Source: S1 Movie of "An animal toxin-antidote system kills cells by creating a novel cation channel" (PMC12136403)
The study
The authors work on PEEL-1, the transmembrane toxin protein of the C. elegans peel-1/zeel-1 toxin-antidote system, and on PMPL-1, a small C. elegans membrane protein. They express the two proteins, alone or together, in cultured human embryonic kidney cells (HEK293T) and examine what happens to the cells.

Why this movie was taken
An end-point assay and images at 48 h cannot show how a cell changes over time, so a single live HEK293T cell transfected with both PEEL-1::eGFP and PMPL-1::mCherry was followed by spinning-disk confocal microscopy at 37 °C. Four panels, left to right: brightfield, PEEL-1::eGFP (grey), PMPL-1::mCherry (grey), and merge (PEEL-1 green, PMPL-1 magenta). The paper labels the nucleus in stills from this movie. One frame every 5 min, 61 frames, about 5 h; the caption gives the start as 18.5 h after transfection, while the figure legend for the stills gives t = 0 as 16 h. Scale bar 10 µm.

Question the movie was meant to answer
Does the appearance of a cell containing both proteins change over these hours, and if so how, where and when?

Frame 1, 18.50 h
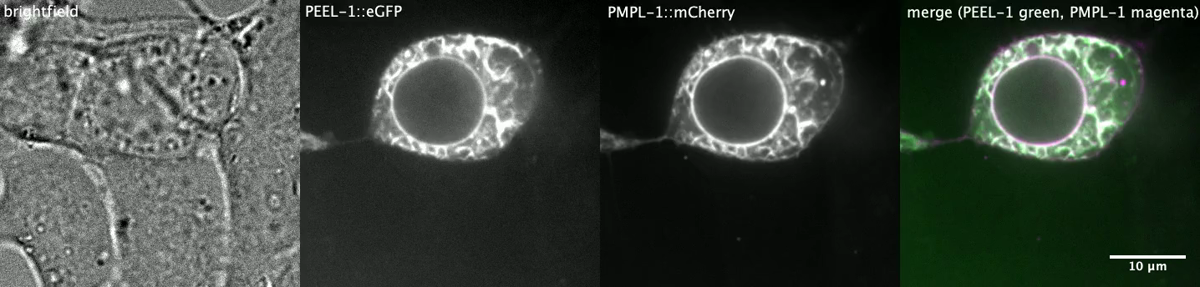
This HEK293T cell is making two worm membrane proteins at once, and both have entered its secretory system, where membrane proteins are normally inserted into the ER and then retained or exported. PEEL-1::eGFP and PMPL-1::mCherry mark nearly the same membranes: a cytoplasmic network and a smooth ring around the dark, round nucleus, as expected for ER continuous with the outer nuclear membrane. The overlap puts the proteins in the same compartment but does not show that they bind. PMPL-1 is relatively stronger at the nuclear rim, in one cytoplasmic spot and faintly along the cell edge away from the thin process, so a little may have moved beyond the ER.

In worms, PEEL-1 is a sperm-delivered toxin that kills embryos lacking the antidote ZEEL-1. Here no antidote was added, and the movie asks what happens over hours to a cell holding PEEL-1 with PMPL-1.

For now the cell looks intact: it keeps its process, its outline is unbroken and both proteins stay in membranes. The ER is already coarse, however, with thick strands around rounded dark spaces, largest on the side opposite the process. These could be early swelling, ordinary organelles excluding the labels, or an effect of overexpression; later frames should help decide.

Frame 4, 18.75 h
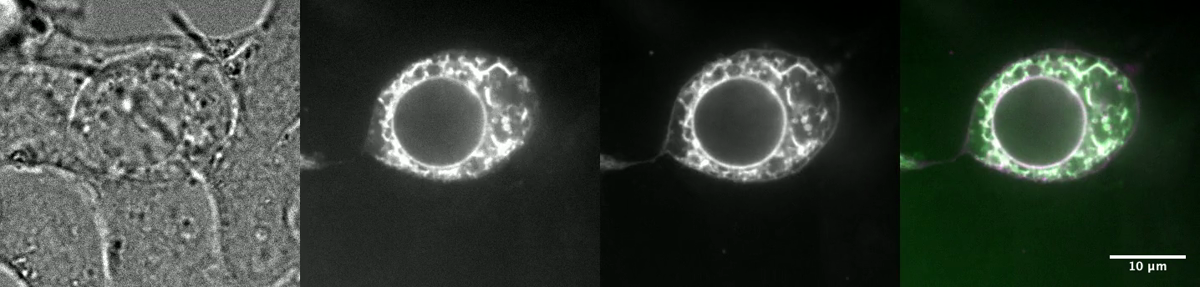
The cell is still alive and remodelling its ER, with no sign yet of lasting damage. The strands carrying both proteins take a new arrangement every five minutes, as ER does when motors and the cytoskeleton pull on it, although slight focus shifts could add to this. The rounded spaces opposite the process do not keep their shapes, which argues against stable, growing vacuoles. Small dots and rings carrying both proteins now lie among the strands there. They could be vesicles, or ER tubules and small swollen ER pieces cut across by the optical section.

PMPL-1 now traces a thin cell edge that PEEL-1 barely marks, supporting the idea that some PMPL-1 reaches the plasma membrane while PEEL-1 stays mostly in the ER. Along one side the ER sits slightly inside that edge, leaving a narrow clear strip. This could be early swelling or a brief change of shape, and one frame cannot decide. The nucleus keeps its size and smooth rim, and the process remains attached.

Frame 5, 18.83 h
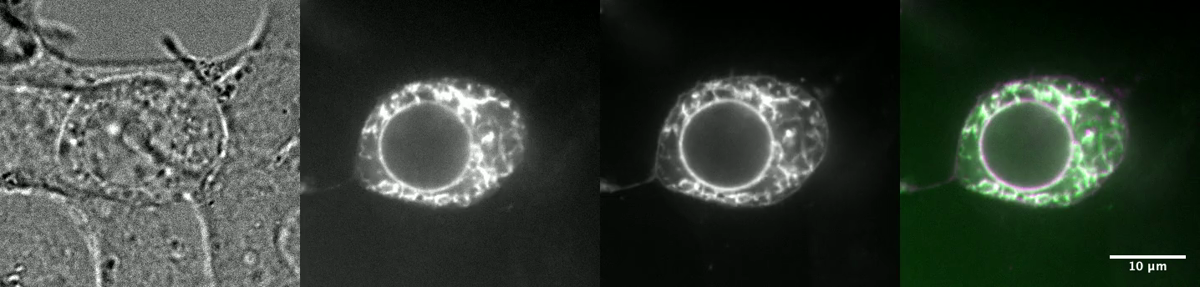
The cell keeps reshaping its ER while its overall structure holds, so there is still no clear toxic response. On the process side, the ER thins out and a label-poor space opens between the nucleus and the cell edge, where strands were packed five minutes earlier. On the opposite side, a thick branched strand above the large space persists in altered form, while smaller strands below it are replaced by a hazier network and a new bright clump. Some thick ER elements therefore last longer than the previous note implied.

ER sheets and tubules are probably being redistributed by motors and cytoplasmic flow. The whole field, neighbours included, shifted together, so the cell did not migrate, and a small focus change may exaggerate the rearrangement.

The new space could be early swelling, but the nucleus keeps its size and the process stays attached. PMPL-1 remains relatively enriched at the nuclear rim and thin cell edge, so the two proteins' distributions have not clearly changed.

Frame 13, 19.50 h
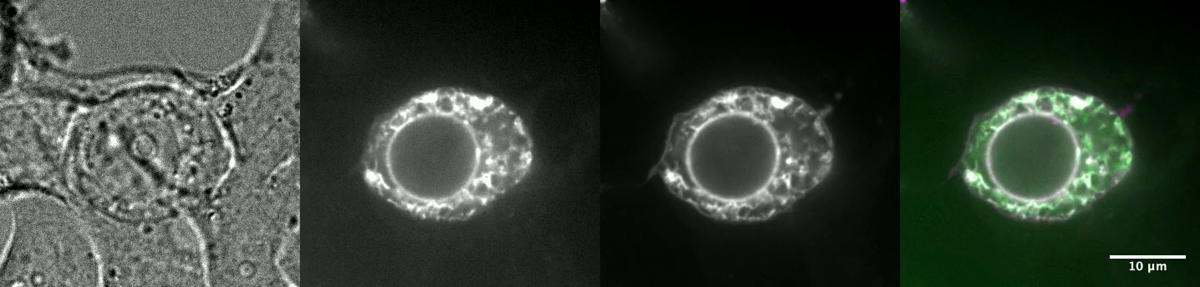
The ER is still remodelling, but it is now also gathering into dense masses, the first change to outlast the five-minute flicker. From about 19.17 h, strands beside the nucleus, on the side away from the process, merge into a compact patch carrying both proteins. It changes shape but persists, and a second patch lies near the process base by 19.50 h. Stacked or crowded ER membrane, driven by overexpression or by early toxin stress, could produce such patches, and the movie cannot separate these causes.

Between the patches, the network now looks more like foam, with thicker walls around small rounded spaces. This could be early vacuolation, although a focal shift could contribute. The large space opposite the process opens and then partly refills, and the process-side gap also refills, so neither was sustained swelling.

PMPL-1 still outlines the cell edge, including a small projection opposite the process. Transmitted light alone shows a smooth, rounded bulge at 19.42 and 19.50 h, on the side away from the cell-free gap. It may be the cell's first bleb, lying outside the confocal plane, but it overlaps a neighbour and could belong to it. The nucleus keeps its size and smooth rim, so the cell shows stress rather than collapse.

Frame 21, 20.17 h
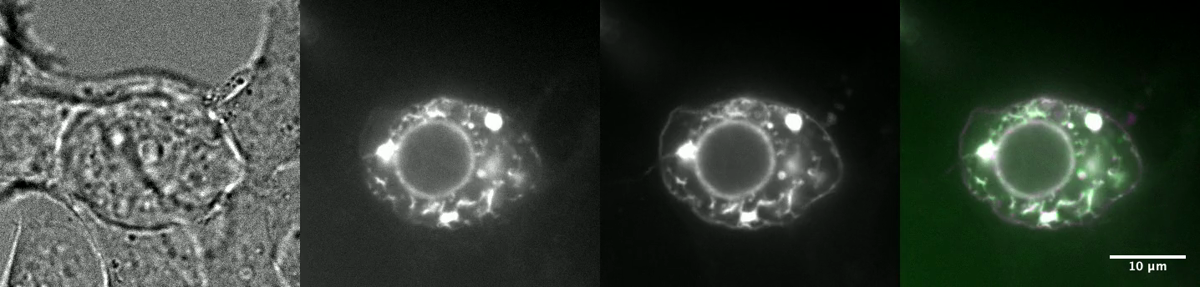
The ER is now losing its network form and collapsing into a few dense masses, a clearer sign of damage than the earlier remodelling. The process-base mass grows and persists, a second consolidates on the opposite side by 19.83 h, and a third joins them along the lower edge by 20.08 h. Both proteins concentrate in all three, while the meshwork between them thins to short, separate-looking strands. Membrane is probably being drawn into stacked or aggregated ER as tubules retract or break. The foam-like spaces did not enlarge, weakening the vacuolation reading.

The cell also blebs repeatedly. PMPL-1 outlines an ER-poor bulge beside the process base at 19.58 h, two at other sites at 19.67 h, a large one at 19.75 h that is gone by 19.83 h, and a pair at 20.00 h. Such retraction usually needs a working actomyosin cortex, so the cell is probably still alive. By 20.08 h the PMPL-1-lined edge stands away from the ER, suggesting ER retraction, mild swelling or both.

The nuclear section shrinks abruptly, from about 11.3 µm across at 19.92 h to 9.3 µm at 20.17 h, while the cell outline hardly changes. Its rim is only slightly hazier. The nucleus may have shrunk or become taller, although an off-centre focal plane is not excluded.

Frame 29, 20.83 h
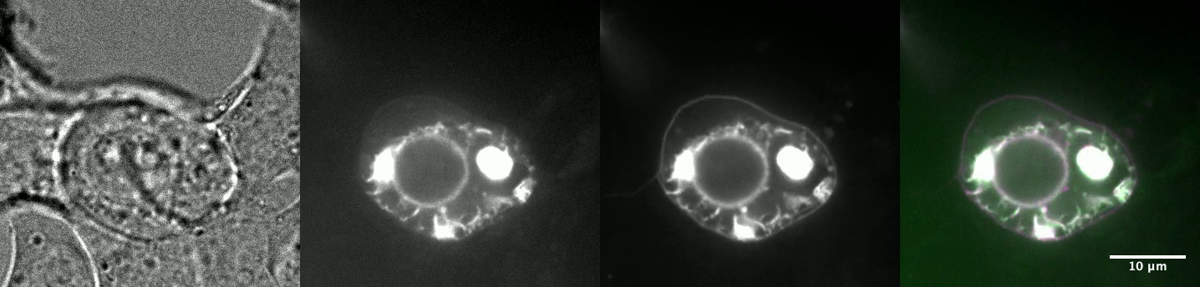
The ER continues to condense into large masses, while the cell surface blebs repeatedly. The mass opposite the process sends out short strands at 20.25 h, elongates by 20.58 h, and is a smooth, rounded body more than 4 µm across by 20.75 h, with little ER around it. It probably grows by drawing in tubules and fusing. However, the earlier haze beside it suggests some of this membrane lay out of focus and moved into the plane. The process-base mass broadens against the nuclear envelope, and a fourth forms near the edge opposite the process. Both proteins fill all of them, consistent with aggregates or with stacked ER membrane. Overexpressed ER membrane proteins can induce such stacks; whether weak self-association of a fluorescent tag is needed is disputed [PMC2737311].

PMPL-1 outlines large, nearly ER-free blebs at 20.25, 20.50 and 20.67 h, each largely withdrawn five minutes later, and a broader one at 20.83 h. Repeated retraction implies a working cortex, so the cell is stressed but probably alive.

The nucleus remains round, but its section stays at roughly 9 to 10 µm, so the reduction first seen near 20.00 h has lasted. A momentary focus slip would not explain that; real shrinkage, a taller nucleus or a lasting change of plane could.

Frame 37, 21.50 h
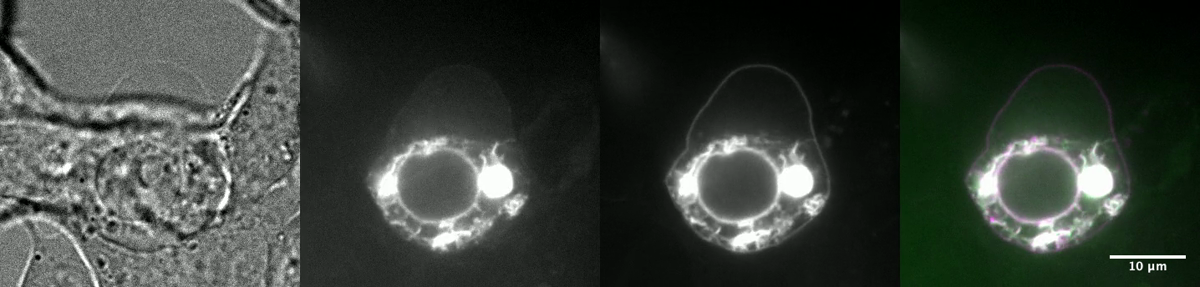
The cell's blebbing intensifies while its ER masses settle against the nucleus. Large PMPL-1-lined bulges rise and shrink within about five minutes, shifting along the side facing the cell-free gap, and the one at 21.50 h stands about 10 µm above the ER, among the largest so far. Bleb growth usually means that cytoplasmic pressure has pushed membrane off a weakened cortex, and retraction that actomyosin has reassembled. Regrowth as large domes suggests that control is failing, although the cell still recovers each time. ER stays out of the blebs, where PEEL-1::eGFP gives only a faint haze with no rim, perhaps from soluble, cleaved eGFP.

The round mass opposite the process moves to the nuclear envelope and touches it by about 21.33 h, changing little in size and keeping a few attached strands. The lower mass instead spreads and the meshwork around it thickens, so ER condensation is neither uniform nor one-way. The edge mass looks porous, more like tangled membrane than a solid aggregate.

The thin process is still joined to the cell at 21.00 h, but from 21.17 h only a faint separate piece remains in view. The cell has probably withdrawn or broken it, unless it left the plane. The nuclear section, 9 to 10 µm across, is still well below its size before 20.00 h; its rim is continuous but shallowly dented beneath the final bleb.

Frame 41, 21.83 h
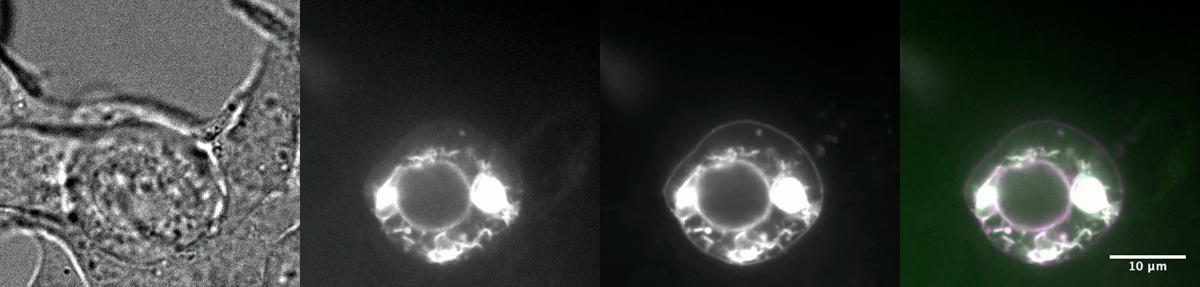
The cell still retracts its blebs, but it is rounding up, and its remaining ER is breaking into coarser pieces. The giant bleb is nearly gone by 21.58 h, another rises on the process side at 21.67 h and retracts by 21.75 h, and a small one at the opposite end then precedes a broad, low dome. These shifting sites suggest repeated local cortical failure and repair. PMPL-1 still forms an unbroken edge and faint eGFP haze stays inside, so there is no sign of rupture. The tiny PMPL-1-rich bodies outside the end opposite the process were there by about 19 h, before the blebs, so these blebs did not shed them.

Below the nucleus, the thickened meshwork gives way to short, thick strands with label-poor gaps, and a small round body carrying both proteins appears at 21.58 h and persists, perhaps a miniature of the large masses. The ER-free margin widens while the cell's long axis shortens, from about 24 µm at 19.50 h to roughly 22 µm now. ER retraction during rounding explains this better than simple swelling, although one plane cannot give volume.

The nuclear dent outlasts the bleb and lies beneath clumped ER, so the bleb probably did not cause it. The nuclear section is again about 9 µm across, as at 20.17 h.

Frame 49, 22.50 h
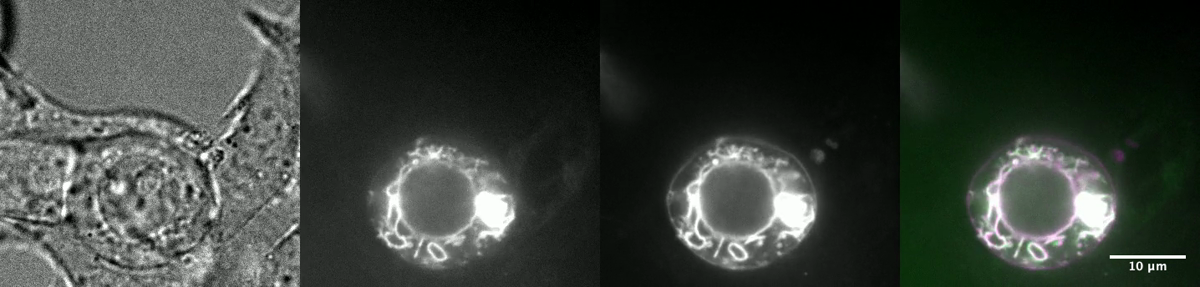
The cell's remaining ER is changing from strands and clumps into smooth, closed-looking loops. Below the nucleus, the lower mass gives way to a loop at 21.92 h, clumps again by 22.08 h, and is a separate ring from 22.17 h that persists while changing shape. The process-base mass loses much of its solid core, and a chain of loops beside the nucleus takes its place by 22.50 h. Both proteins line these loops, so those masses were probably folded or stacked membrane rather than solid aggregates, though focus may add to the change. The loops could be swollen cisternae, which would revive the vacuolation idea, or sheets curled around cytoplasm. The mass opposite the process stays compact, about 5 µm across.

Large blebs rise at 21.92, 22.08, 22.17 and 22.33 h at shifting sites, and only a low dome is left at 22.42 h. The cell ends more nearly round with an unbroken PMPL-1 edge, so the cortex still retracts blebs. The nucleus is smooth and rounder again, so its dent was largely reversible. Its section is still below 10 µm, compared with more than 11 µm before 20.00 h, so the reduction is sustained.

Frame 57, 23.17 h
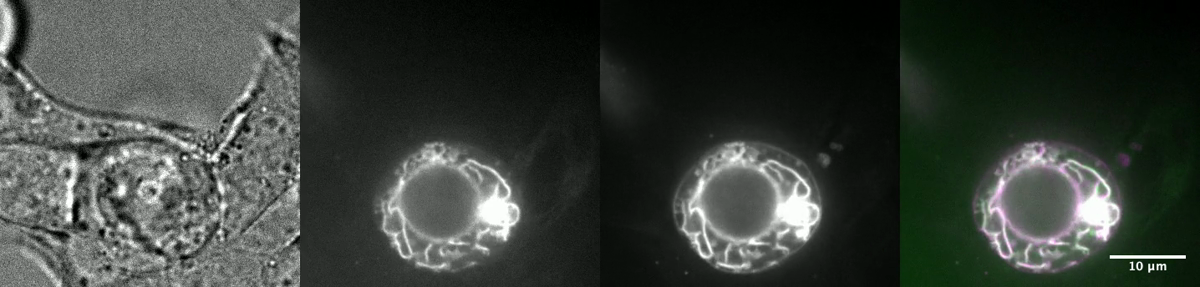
The ER is unfolding into long, smooth profiles, and now even the compact mass opposite the process takes part. From 22.75 h a thick strand carrying both proteins lines the mass's outer side. It lengthens along the cell edge, arches over a label-poor space to near the nucleus by 23.08 h, then draws in to a narrower, partly doubled band by 23.17 h. The mass probably contains stacked or folded membrane that can peel off as sheets, which argues against a purely solid aggregate, although focus may exaggerate the change.

The lower ring deforms by 22.75 h and is open strands by 22.83 h. That favours curled sheets over a stable swollen cisterna there and again weakens the vacuolation reading; elongated loops on the process side persist.

The cell keeps blebbing. A large bleb at 22.67 h has sunk to a low dome by 22.75 h, another rises on the process side at 22.83 h, and a smaller one rises at the opposite end at 23.08 h; the last two are gone five minutes later. The PMPL-1 edge remains continuous and the nucleus round, so the cell is still probably alive.

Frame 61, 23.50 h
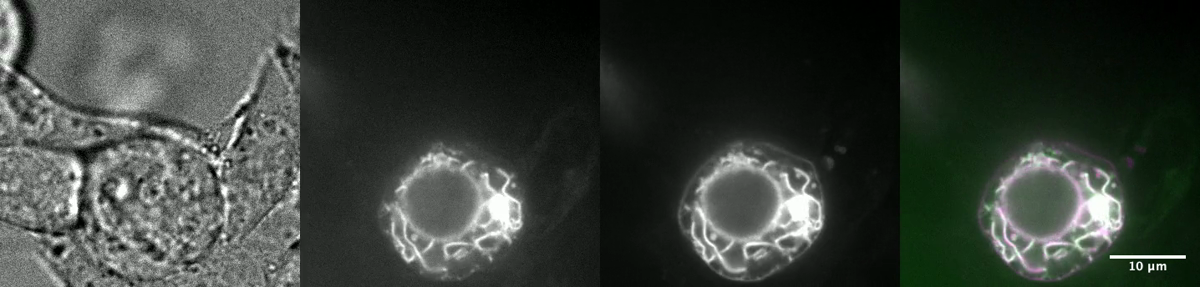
The cell goes on blebbing and rearranging its ER without settling into a new state or losing membrane integrity. Curved strands carrying both proteins keep changing beside the mass opposite the process: one arches up the cell edge, is angular at 23.42 h and is shorter pieces by 23.50 h. The mass's dense core looks smaller as strands fan from it, supporting folded membrane over a solid aggregate, though focus may contribute. The elongated loops on the process side persist but do not swell, so there is still no steady vacuole growth.

A large PMPL-1-lined bleb, nearly ER-free with faint eGFP haze, rises on the process side at 23.33 h and is gone by 23.42 h; a low bulge remains at 23.50 h. The cortex can therefore still recover. The nucleus stays nearly round, with a section of about 9 to 10 µm, so the cell ends damaged but probably alive.

Over five hours the ER went from network to masses and coarse strands, with clear blebbing from 19.58 h. Without single-protein controls, this movie cannot assign that to the pair.

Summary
PEEL-1 and PMPL-1 enter the ER membrane of this cell, where they overlap around the nucleus and through the cytoplasm; some PMPL-1 also reaches the cell edge. At 18.50 h the ER is a coarse, connected network. From about 19.17 h it gathers into dense patches, and between 19.83 and 20.83 h it collapses into large masses carrying both proteins, with only fragments between them. Blebs, almost free of ER, are clear from 19.58 h and recur to 23.33 h, in about half of the frames; transmitted light hints at a first one at 19.42 h. The cell retracts them, so its actomyosin cortex probably still works.

The nuclear section falls from about 11.3 to 9.3 µm across between 19.92 and 20.17 h and stays small. The thin process separates by 21.17 h, and the cell rounds up: its long axis shortens from about 24 to 20 µm while the short axis stays near 18 to 19 µm. From about 22 h the process-base mass opens into loops, and from 22.75 h strands peel from the larger mass opposite the process, suggesting that both held folded membrane. The PMPL-1-lined edge looks continuous throughout.

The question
Yes, the cell's appearance changes, and the movie shows clearly where and when: the ER goes from network (18.50 h) through patches (19.50 h) to masses (20.83 h), then loops and thick strands (22.50 and 23.50 h), while the surface blebs and the cell rounds. The legend's clock would make these times 2.5 h earlier.

The movie only partly explains the change. Rupture and death are not seen, and sustained vacuole growth is not established. Apart from blebs, the cell's section does not enlarge, but one optical plane cannot give volume, so swelling in height is not excluded. With one cell and no single-protein or unrelated-membrane-protein control, the change cannot be assigned to the pair rather than to overexpression, tags or imaging stress.

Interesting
1. PMPL-1 lines the cell edge and blebs, where PEEL-1 shows only a faint haze and no rim. PMPL-1 may be exported while most PEEL-1 stays in the ER. I am fairly confident of the difference, less of its cause. Surface biotinylation and a plasma-membrane marker, with tags swapped, would test it.

2. The ER masses form and then partly unfold. They may be stacked ER rather than solid aggregates; stacks induced by an overexpressed ER protein are dynamic and can form even with a monomeric tag, so weak eGFP self-association may not be needed [PMC2737311]. Confidence is moderate, because focus changes could mimic unfolding. Correlative electron microscopy, FRAP and monomeric tags would distinguish these.

3. The nuclear section shrinks within about 15 minutes of 19.92 h, as the ER collapses, and remains small at 23.50 h. The nucleus may lose volume through altered ion and water balance, or it may become taller or sit off-centre in the plane. Confidence is high for the smaller section and low to moderate for lost volume. Z-stacks with a chromatin marker would measure volume, and varying medium osmolarity would test water movement.

